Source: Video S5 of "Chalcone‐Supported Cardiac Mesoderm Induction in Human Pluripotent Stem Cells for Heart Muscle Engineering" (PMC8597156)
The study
The authors differentiate human embryonic stem cells (HES2 line) towards heart muscle in 2D culture. Their standard protocol applies activin A, BMP4, CHIR99021 and FGF2 for the first 3 days, then the Wnt inhibitor IWP4. They test whether small molecules called chalcones can be used in place of BMP4.

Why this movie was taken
It is one of a set of day-22 recordings comparing cultures made without BMP4, with BMP4, or with one of three chalcones instead of BMP4. This one is the culture given 4-fluoro-4'-hydroxychalcone (compound 6a, printed as "Cpd 6a" in the opening frame) instead of BMP4. It is a single field of live cells in transmitted light, apparently phase contrast (the method is not stated here); no fluorescent marker is shown and the colour tints report nothing. Differentiated cultures of this kind can contain cardiomyocytes and fibroblast-like stromal cells, but no cell type is labelled in the frames. Dose, frame interval, playback speed and scale are not given.

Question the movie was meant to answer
Is there spontaneous contractile activity in this culture on day 22 and, if so, where, how often and how coordinated is it?

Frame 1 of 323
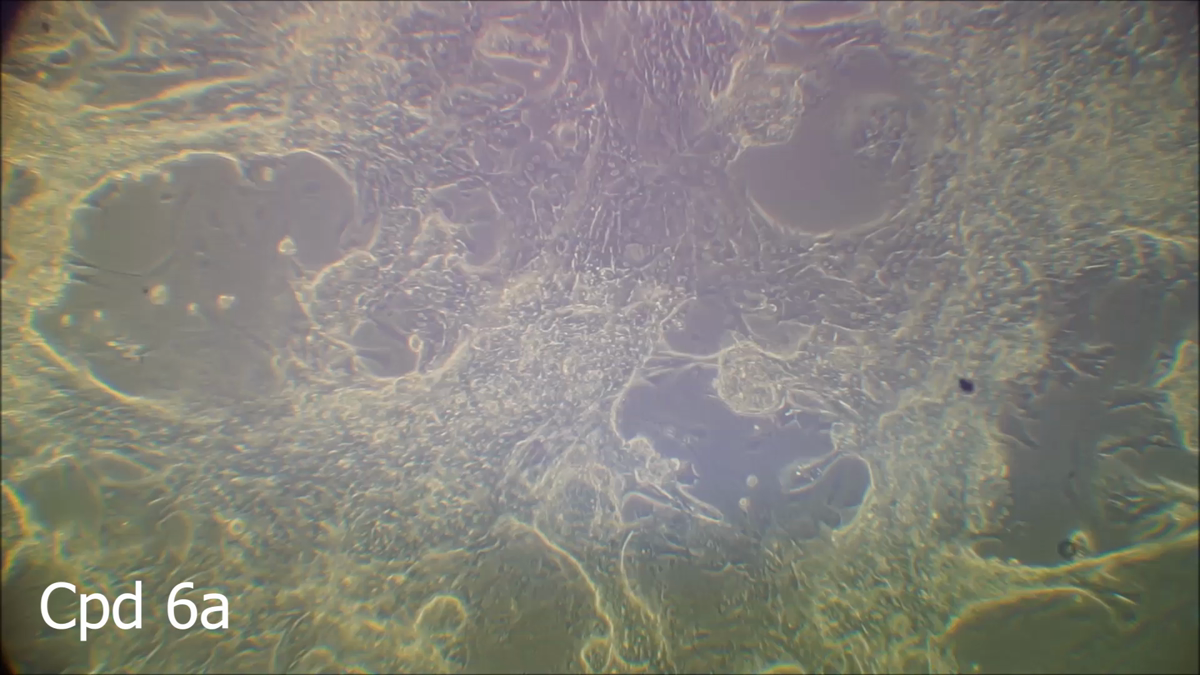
By day 22 these human embryonic stem cells have built a dense, uneven tissue, and the question is whether any of it is working heart muscle. In the standard protocol, activin A, BMP4, FGF2 and Wnt activation by CHIR99021 push cells into mesoderm, and IWP4 then blocks Wnt signalling to favour cardiac fate; here compound 6a stands in for BMP4. In other stem-cell-derived cultures, immature cardiomyocytes depolarise spontaneously, calcium enters and releases more from internal stores, and the sarcomeres shorten. Gap junctions pass the excitation on, so coupled cells beat together, while stromal cells are merely tugged along.

In this frame the cells form crowded, probably multilayered sheets, with elongated cells aligned in streams that suggest tension along the tissue. The sheets surround smooth open areas, either bare or covered by very thin cells, with bright, thick borders where the tissue has probably pulled back. Compact clusters project into some openings, and a few rounded cells, perhaps dying or loosely attached, lie within them. Strands bridging the sheets could carry both excitation and pull.

Shape alone cannot identify cardiomyocytes, and one still frame cannot show contraction. The test is whether tissue shortens quickly and returns, repeatedly, and whether separate regions do so together.

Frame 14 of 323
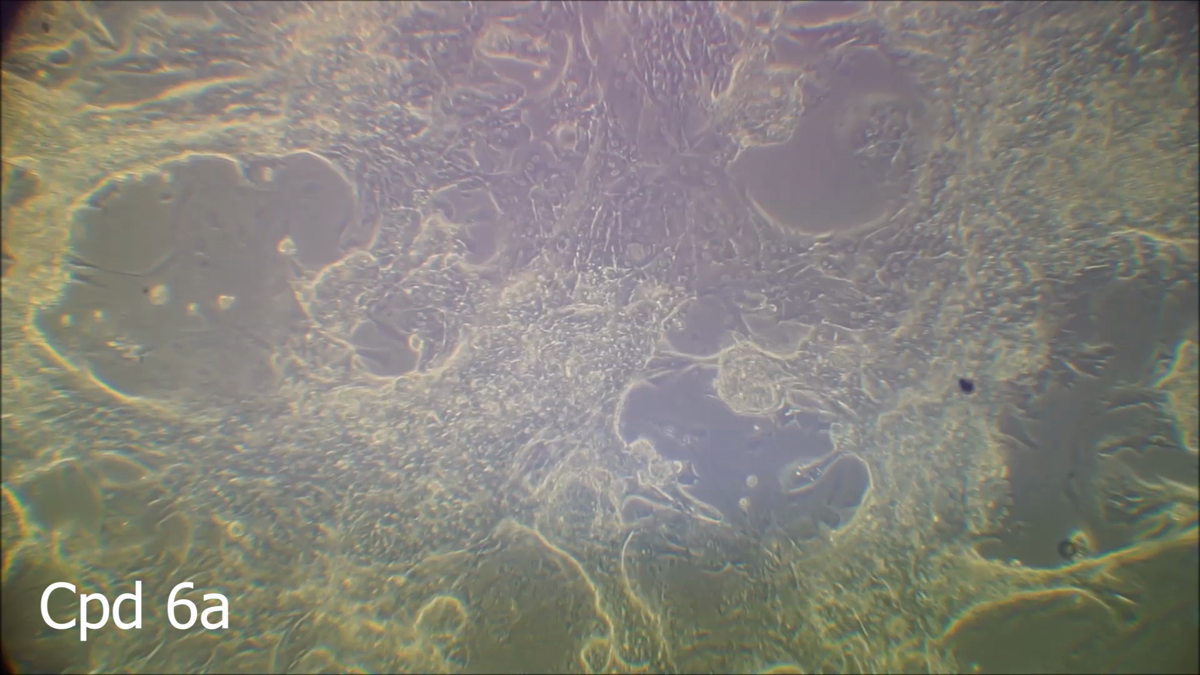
The tissue is relaxing from a contraction that was already under way when the recording opened. Over these frames the dense central sheet slides back toward the central opening, whose left edge moves with it, while the sheet along the left side of the large opening moves in toward that opening. Tissue near the top edge and in the lower right recoils at the same time. The central sheet returns about 0.5% of the field width, and about two thirds of the recoil is over by frame 14. The rounded cells in the large opening stay where they are, so the dish and camera did not move.

Recoil of separate regions together, within about a dozen frames, is far faster than stromal retraction or cell crawling if playback is near real time. It fits cardiomyocytes in which calcium is falling and cross-bridges are detaching, with stretched neighbours and matrix probably helping to pull the tissue back. The shortening phase happened before the first frame, so repetition is still needed to call this beating, and the unknown frame interval leaves its rate open.

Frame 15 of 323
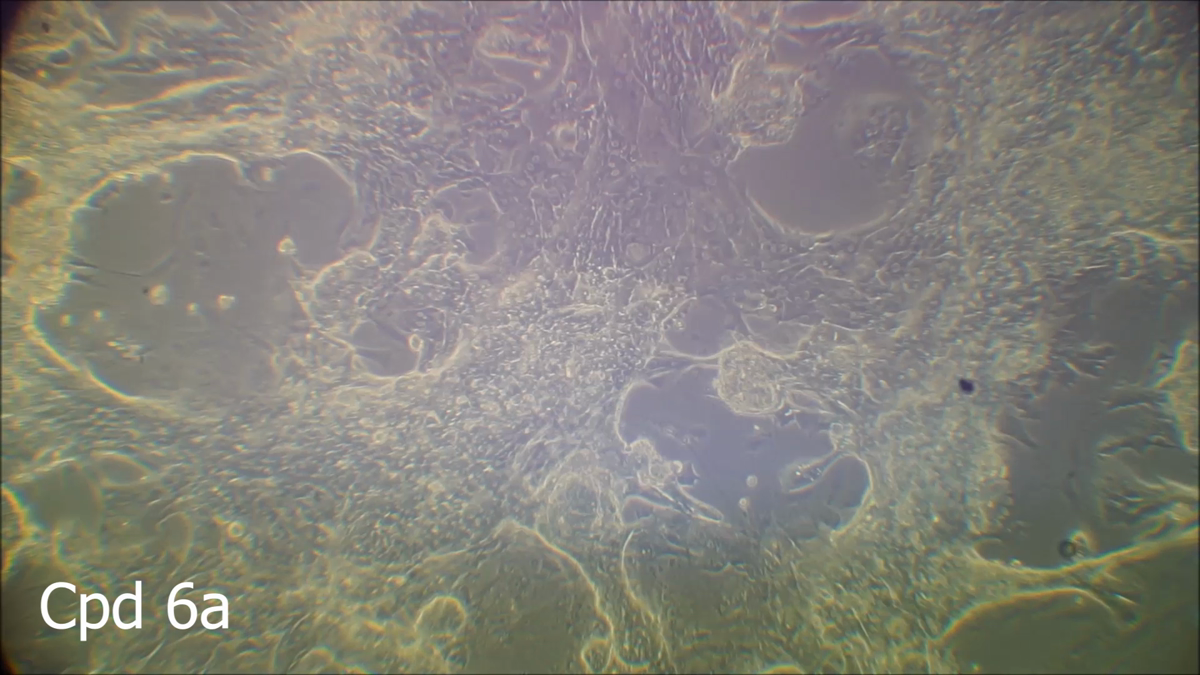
The tissue is finishing its recoil across this single frame step. About a third of the opening displacement remained at frame 14 and just under a quarter at frame 15, so the dense central sheet and the edges beside it are nearly back to their resting places. The rounded cells in the large opening keep still, as they did through the earlier recoil. The crisper cell texture across the whole field is a video compression refresh, which coincides with the end of relaxation but has no direction of pull.

If cardiomyocytes are responsible, cytosolic calcium is now probably close to its diastolic level, and the remaining slow movement is likely passive spring-back of the surrounding tissue. No new shortening starts here.

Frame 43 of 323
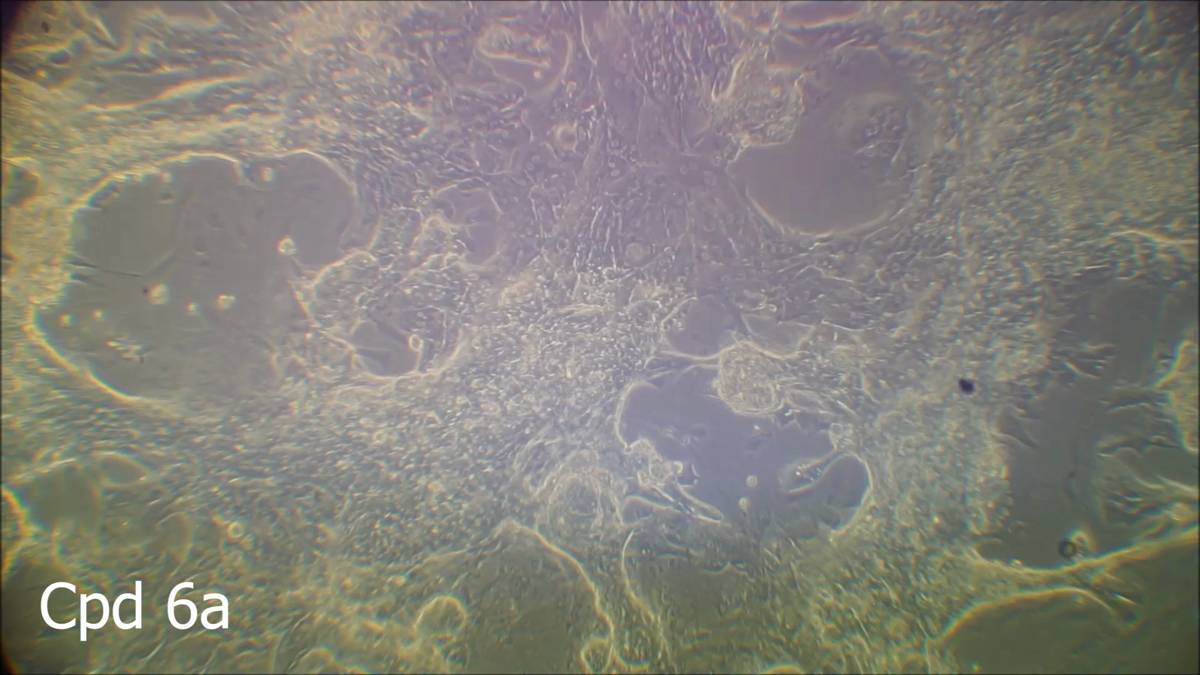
The tissue rests after its recoil, with no new shortening. The last small part of the displacement fades slowly over these frames, and the dense central sheet, the left edge of the central opening and the sheet to the left of the large opening then hold their places. The rounded cells and the neighbouring cell-packed cluster do not move either.

Settling to a stable position argues against slow retraction of the sheet, which would keep creeping. If cardiomyocytes made the earlier movement, they are now probably in diastole: calcium is low, sarcomeres are relaxed, and in other stem-cell-derived cardiomyocytes the membrane drifts back toward threshold during such a pause. If playback is near real time, this quiet stretch lasts about a second, which is an ordinary gap between spontaneous beats.

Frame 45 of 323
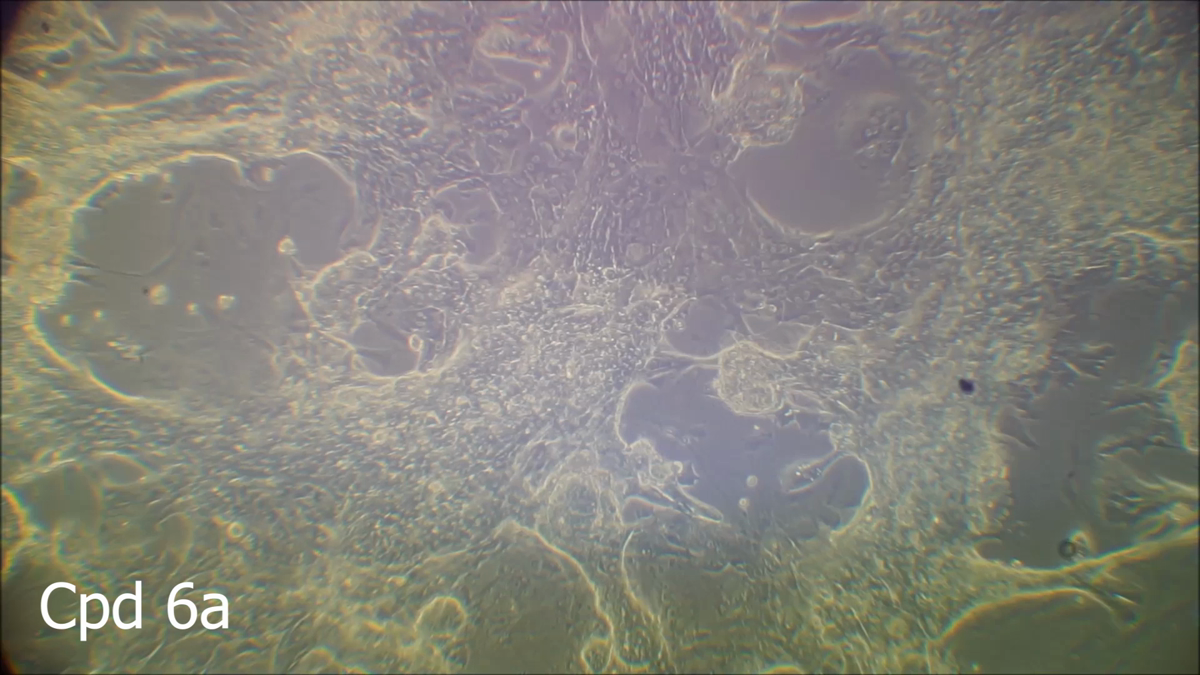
The tissue stays at rest over these two frame steps, with no onset of a beat. The granular, densely packed sheet in the middle of the field took part in the opening recoil, so a new contraction should show there first or at the same time as elsewhere, drawing in the border of the central opening. The border, the parallel elongated cells that run into the sheet and the bright rounded cell in the neighbouring cluster all keep their spacing. Cell outlines sharpen slightly without moving, as in the earlier single-step comparison, which probably reflects video compression rather than sarcomere shortening.

So short a window only says that no visible contraction began here. It fits contractile tissue still in the pause that followed the opening recoil.

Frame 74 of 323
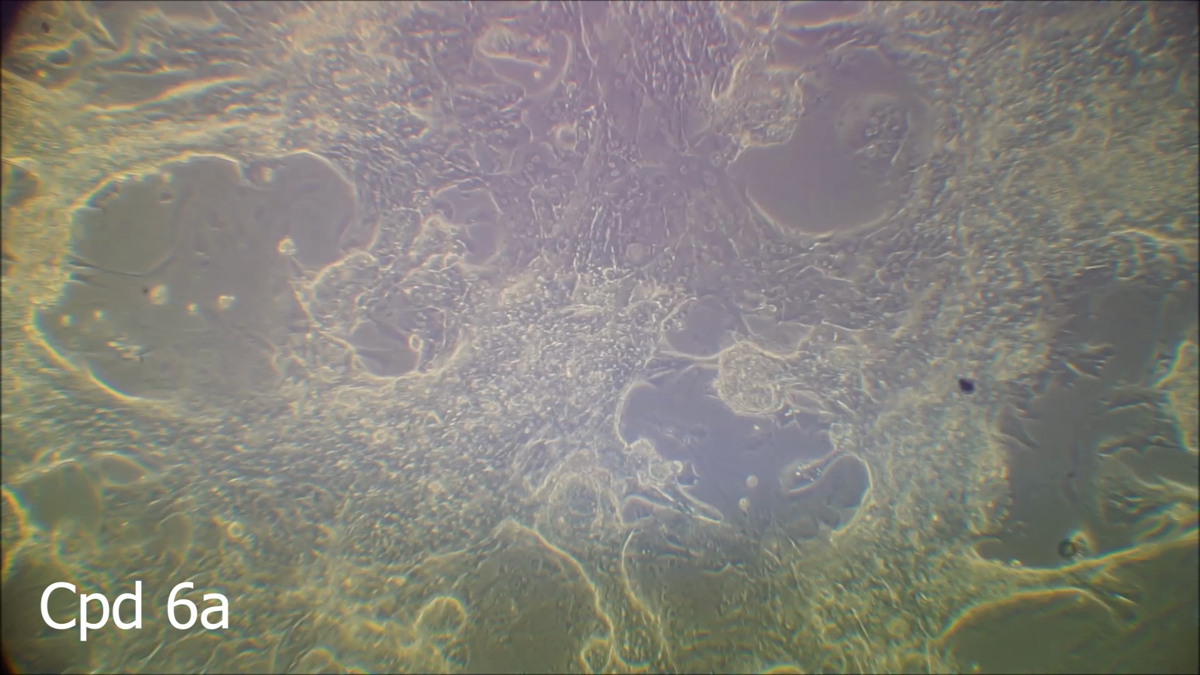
The tissue rests through almost all of this stretch and starts to contract only in its last frame or two. Up to about frame 72 the dense central sheet, the right-hand free edge, the strand running from it and the left margin of the large opening all hold their positions. By frame 74 the central sheet and the tissue near its lower edge have begun to shift away from the central opening, by roughly a sixth of the distance covered in the opening recoil.

The long stillness, about 55 to 60 frames after the opening recoil ended, looks like the pause between two beats. In other stem-cell-derived cardiomyocytes such pauses end when pacemaker current and calcium leak bring the membrane to threshold and the next action potential fires. The strand's taut shape probably reflects steady tension from non-muscle actomyosin and matrix, which stromal cells can maintain without beating.

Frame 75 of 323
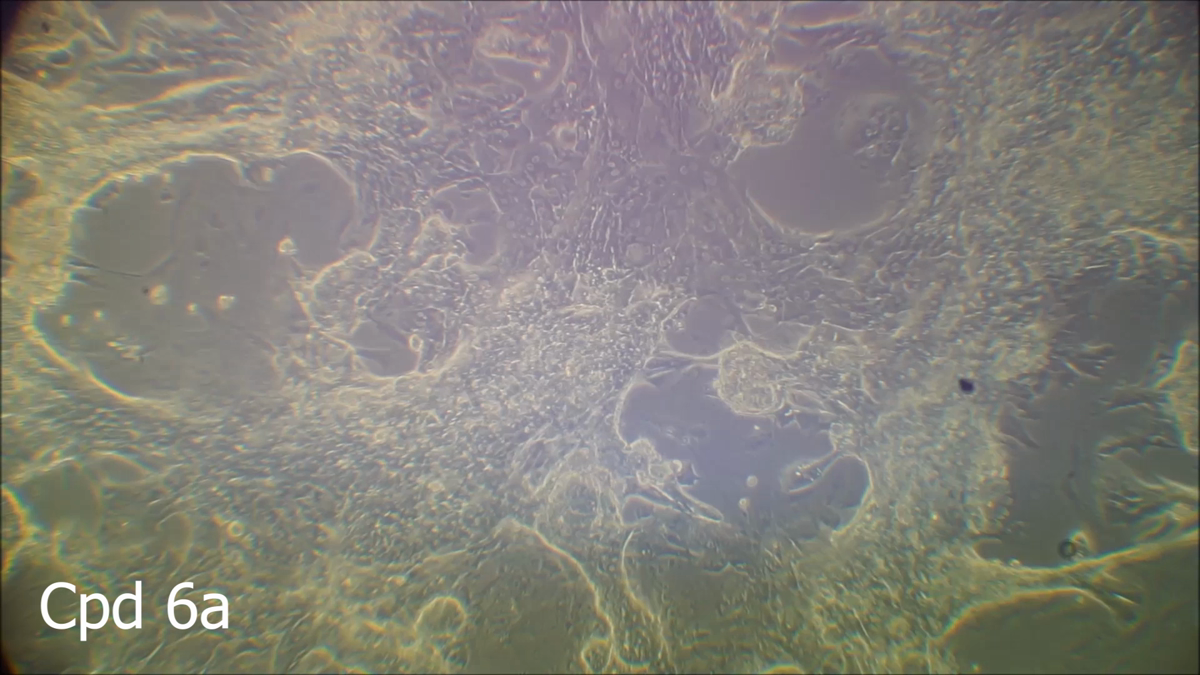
The tissue is now clearly contracting, and the shortening spreads through the field across this single frame step. Displacement more than doubles, reaching over a third of its eventual opening-recoil size. The central sheet pulls away from the central opening toward the cell-packed cluster, the left margin of the large opening moves outward, and tissue near the top edge shifts too. The looped cell in the cluster and the rounded cells stay in place.

Widely separated regions start within a frame or two of each other, which suits an action potential passing through gap-junction-coupled cardiomyocytes better than a pull creeping through passive tissue; mechanical drag probably adds to it. The crisper outlines come from a video compression refresh that recurs every 30 frames and happens to fall on this beat, so sharpness should be ignored and displacement trusted.

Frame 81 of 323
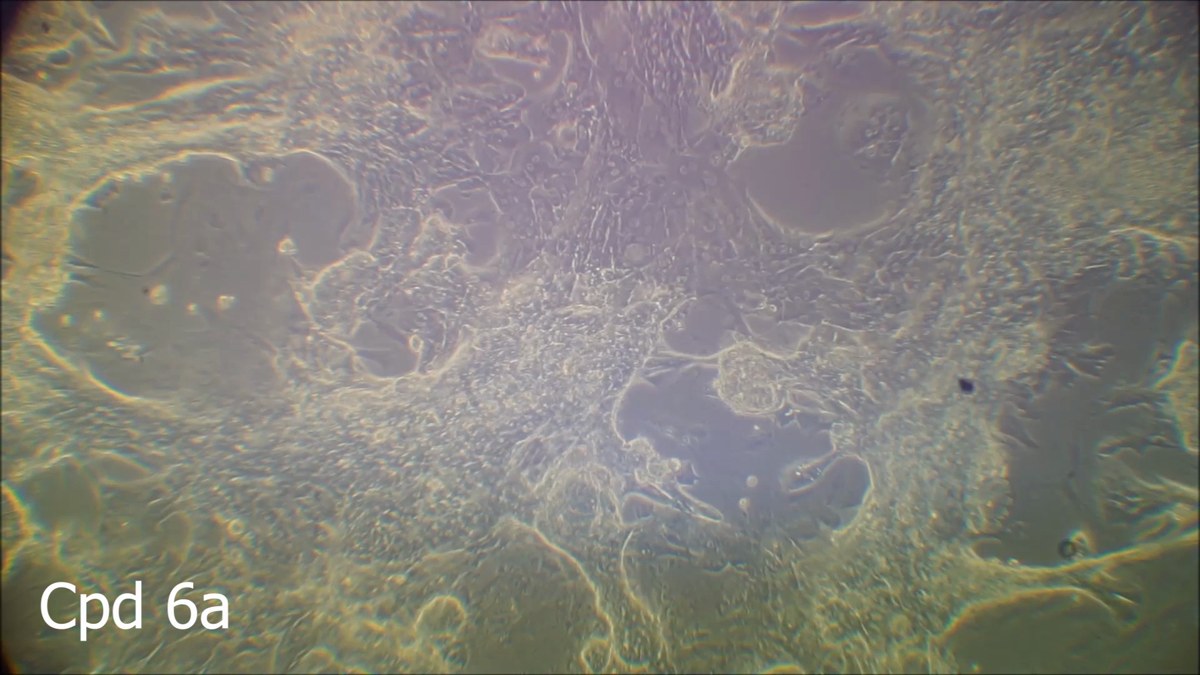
The tissue shortens through most of its contraction here, going from over a third of full displacement at frame 75 to about nine tenths at frame 81. The dense central sheet moves furthest, about 0.5% of the field width, and carries the central opening's left edge with it. Tissue beneath the cell-packed cluster moves the opposite way, so the two converge on a band of sheet between them. The left margin of the large opening moves outward, and the top edge and lower-right tissue contract too.

The rounded cells stay still while about half of the textured tissue shifts, which rules out stage drift. Sarcomere shortening after an action potential and calcium release fits this speed and reversal best. Several separate places of convergence suggest more than one contractile patch; between them, margins such as the tissue beside the central opening are stretched, probably as passive followers. Their near-simultaneous start suggests coupling.

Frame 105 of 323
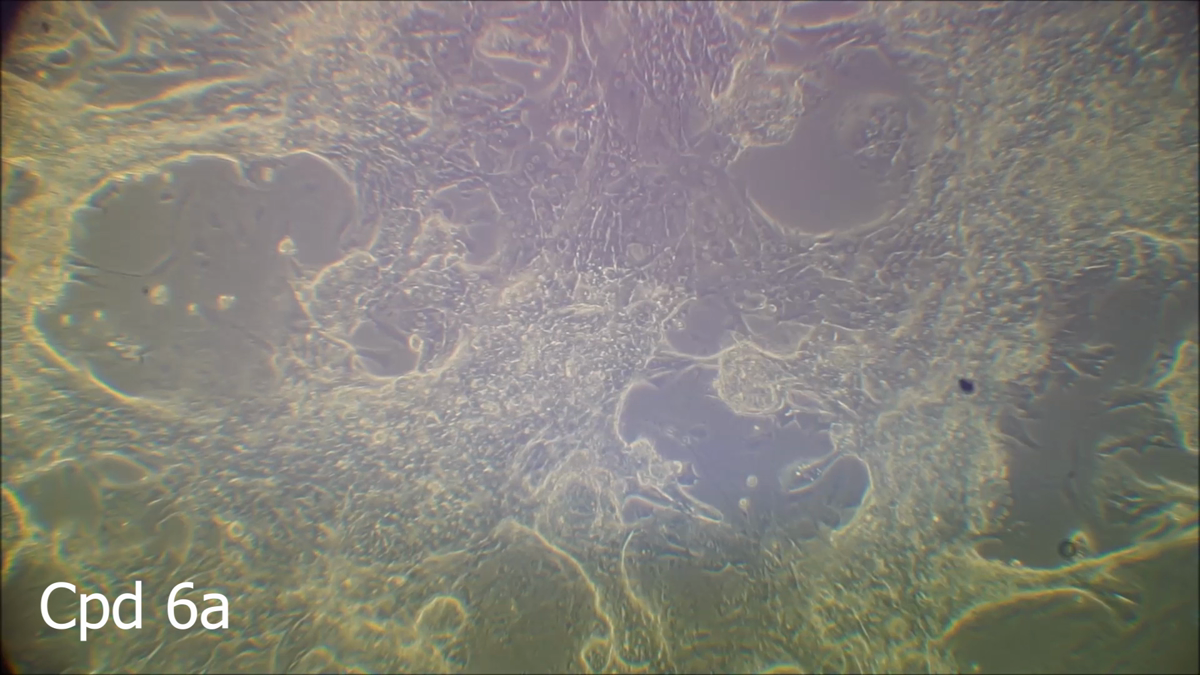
The tissue reaches peak contraction near frame 88, eases only slowly until about frame 100, then recoils quickly. By frame 105 about a quarter of the displacement is left. The dense central sheet slides back toward the central opening, the left margin of the large opening moves inward again, and the top edge and lower-right tissue relax over the same few frames, while the rounded cells stay put.

Half-maximal shortening lasts about 28 frames, or 0.9 seconds if playback is real time at 30 frames per second. That is a long contraction, followed by a fast release. In other cardiomyocytes, SERCA returns calcium to the sarcoplasmic reticulum and sodium-calcium exchange expels it, so cross-bridges detach; stretched neighbours probably help the recoil. In other stem-cell-derived cardiomyocyte sheets, attachment to rigid plastic or glass goes with prolonged, locally variable contraction (PMC9299844), which may apply here. The shortening and release match the relaxation seen at the opening, so the culture is beating.

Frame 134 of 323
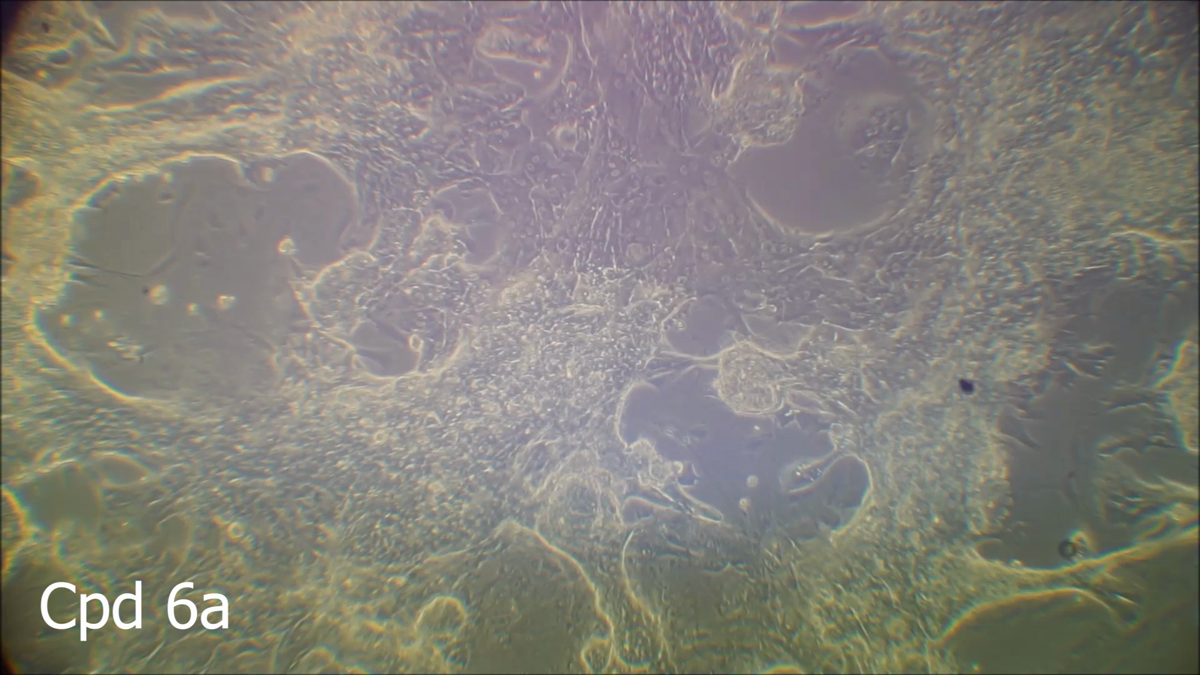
The tissue finishes relaxing within the first five to ten frames and then rests, with no second shortening. The dense central sheet, the central opening's left edge, the left margin of the large opening and the tissue near the lower-left corner all settle close to their earlier resting positions and hold there.

Return to nearly the same place shows an elastic tissue pulled by a transient force, since stromal retraction would leave a lasting shift. If cardiomyocytes drive the beats, cytosolic calcium is now probably low. In other stem-cell-derived cardiomyocytes, pacemaker current and calcium leaking from internal stores slowly bring the membrane back to threshold during such pauses.

The two relaxations so far reached their midpoints about 91 frames apart, roughly 3 seconds if playback is real time at 30 frames per second. That is slow, and one interval cannot show whether it is regular.

